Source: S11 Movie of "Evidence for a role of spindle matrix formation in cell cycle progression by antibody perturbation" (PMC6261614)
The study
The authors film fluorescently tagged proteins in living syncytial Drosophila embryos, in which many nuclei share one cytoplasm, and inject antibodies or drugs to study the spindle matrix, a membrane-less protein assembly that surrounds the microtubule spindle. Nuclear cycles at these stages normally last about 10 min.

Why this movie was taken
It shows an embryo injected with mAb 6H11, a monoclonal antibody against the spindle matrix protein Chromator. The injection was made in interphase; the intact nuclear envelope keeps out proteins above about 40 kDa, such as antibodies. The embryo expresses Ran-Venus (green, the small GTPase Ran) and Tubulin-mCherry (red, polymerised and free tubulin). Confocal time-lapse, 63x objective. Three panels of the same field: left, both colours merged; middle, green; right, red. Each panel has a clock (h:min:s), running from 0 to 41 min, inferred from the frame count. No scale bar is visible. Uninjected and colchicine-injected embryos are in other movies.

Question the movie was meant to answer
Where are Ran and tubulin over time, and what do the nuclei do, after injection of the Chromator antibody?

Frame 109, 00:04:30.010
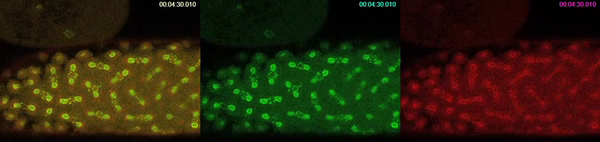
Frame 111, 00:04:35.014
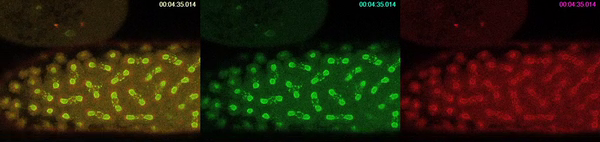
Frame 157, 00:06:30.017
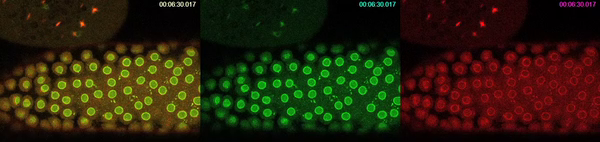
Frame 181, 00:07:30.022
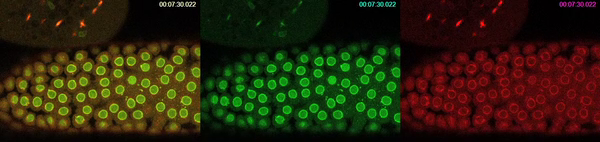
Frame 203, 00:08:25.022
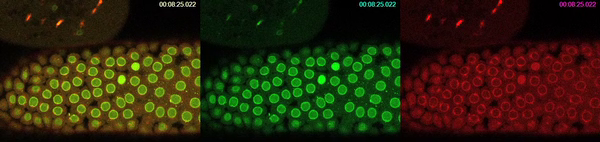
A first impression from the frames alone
The two nuclei that hyperaccumulate Ran appear to be sisters from one spindle, and they fail together. The notes call this pair two neighbouring nuclei. Stepping back through the close-ups (8:25, 7:30, 7:00, 6:30, 5:50, 4:40), both lead to the two ends of one obliquely oriented telophase figure, with Ran-positive beads between them at 4:40 and 5:50. That figure was among the blurred ones at 4:30, and its daughters look slightly closer together than most sister pairs at 4:40. Every other sister pair nearby stays normal. In other syncytial embryos, paired sister failure usually points to a segregation or DNA defect in the mother, such as a chromatin bridge, and leads to removal from the cortex. Local injection damage would have no reason to pick out sisters. The first division may therefore not have been wholly normal, though one pair cannot be tied to the antibody.

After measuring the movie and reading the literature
Twin nuclei from one flawed division fail together
In this one embryo, the only two nuclei seen to overfill with the protein Ran were sisters from one spindle that stayed unusually close and regained sharp borders late, as expected if a faulty division marked both for removal, although no DNA was filmed to prove it.

What could not be tested comes first. This movie has no DNA marker, the control-antibody movie was not opened, and the uninjected Ran movie ends before the event would occur. A chromatin bridge and any role for the antibody therefore stay inferences.

The central observation holds. Both of the only two overfilled nuclei (2 of 2; one pair, one embryo) track back to the ends of one telophase figure and one spindle, so the test that could have refuted sisterhood did not.

The division looked unusual before Ran changed. The daughters were the closest of 16 sister pairs from 4:50 to 5:20; their edges and rims were among the weakest of 32 nuclei, then recovered. Against this, the anaphase figure had an ordinary length, and the beads and necks between them are matched or exceeded in normal pairs. Because this is one plane, depth or a late tilt could also bring projected nuclei closer and make them look small and soft. Equally soft pairs nearby were not as close, so I prefer a true defect, at about 75%, with a bridge at about 50%.

Ran then rose at 7:15 in one sister and 7:25 in the other, to about 14 robust deviations, while the largest value among 43-50 other nuclei was 2.6. Both left the plane, and probable remnants were seen later. Apparent tubulin filling is no stronger than bleed-through.

The sister 6H11 movie with labelled histone gives partial support. One of two bridged pairs was lost as a pair; the other persisted, and at least two further nuclei were lost without a failing neighbour close by. Paired loss after a bridge is possible in these embryos, but neither certain nor the only route.

The kind of event is known. A recent study found that every tracked pairwise loss in the fly blastoderm was of sisters, after segregation defects and delayed telophase. Its failing nuclei lost NLS-GFP; here Ran concentrates. That direction, in one pair, is all that is left as new.

The source paper shows the remnants in Fig 6D without comment, draws Ran as unchanged in S3 Fig, and calls the first mitosis unaffected. These movies are a mild caution to that statement, not a refutation, because fallout also occurs spontaneously and a bright Ran body is present at frame 1. The deciding experiment is a count of bridged and lost sister pairs after 6H11 and control antibody, with histone and Ran together.

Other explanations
1. Depth or tilt explains the telophase look and the shared failure has another cause (about 17%). For: regional blur at frame 109, soft neighbours K and L, section size depends on depth. Against: anaphase length normal, and the pair is shorter than equally soft pairs (K 15.0, L 13.6, O 18.9 px at 117). My first draft said blur could not shorten or shrink; tilt and depth can, so this is raised.
2. Local damage hitting two neighbours (about 8%). For: adjacent nuclei. Against: other neighbours, equally close, stay normal; abnormal look precedes the rise.
3. 6H11 disturbs segregation in the first mitosis (perhaps 15-20%; compatible with the best explanation). For: two of two informative 6H11 movies contain a defective-looking division. Against: spontaneous fallout is known, no control count, only 1 pair here.
4. Envelope rupture with tubulin flooding in: not testable because of red/green bleed-through; simple rupture would be expected to release Ran.

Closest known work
Nearest, opened: PMC13197460. In fly blastoderms every tracked pairwise nuclear loss was a loss of sisters, preceded by segregation defects and delayed telophase at all temperatures tested; DNA-damage response, envelope instability and expulsion follow. Same: sister pairing, late telophase, loss within minutes. Differs: their failing spindles are short, whereas this anaphase figure was ordinary; their failing nuclei LOSE NLS-GFP and SLBP, whereas Ran-Venus concentrates here; no antibody. Left as new: only the direction and timing of the Ran signal, in one pair. PMC3616919 (opened at search words): nothing relevant. Not opened, abstracts only: PMC3566930 (MOF, chromatid bridges, Chk2), PMC10153138 (Btsz, spindle collisions, fallout).

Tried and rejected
Bridge by gap intensity: highest minimum at 117-123 (green 33, next 24) but the gap is also the shortest, and normal pairs match it later. Bridge by facing necks: not special. Short anaphase spindle: rejected, normal length. Tubulin entry: same red/green ratio as bleed-through. S9 as negative control: too short. S10 outliers up to z 5: crowded, differently shaped detections, not read as failing nuclei. Mother nucleus and metaphase spindle: nothing odd by eye at frames 1-85. S1 as a clean replicate: rejected, only 1 of 2 bridged pairs lost, and unpaired losses occur. Searches for fallout with nuclear import or retention: nothing closer.

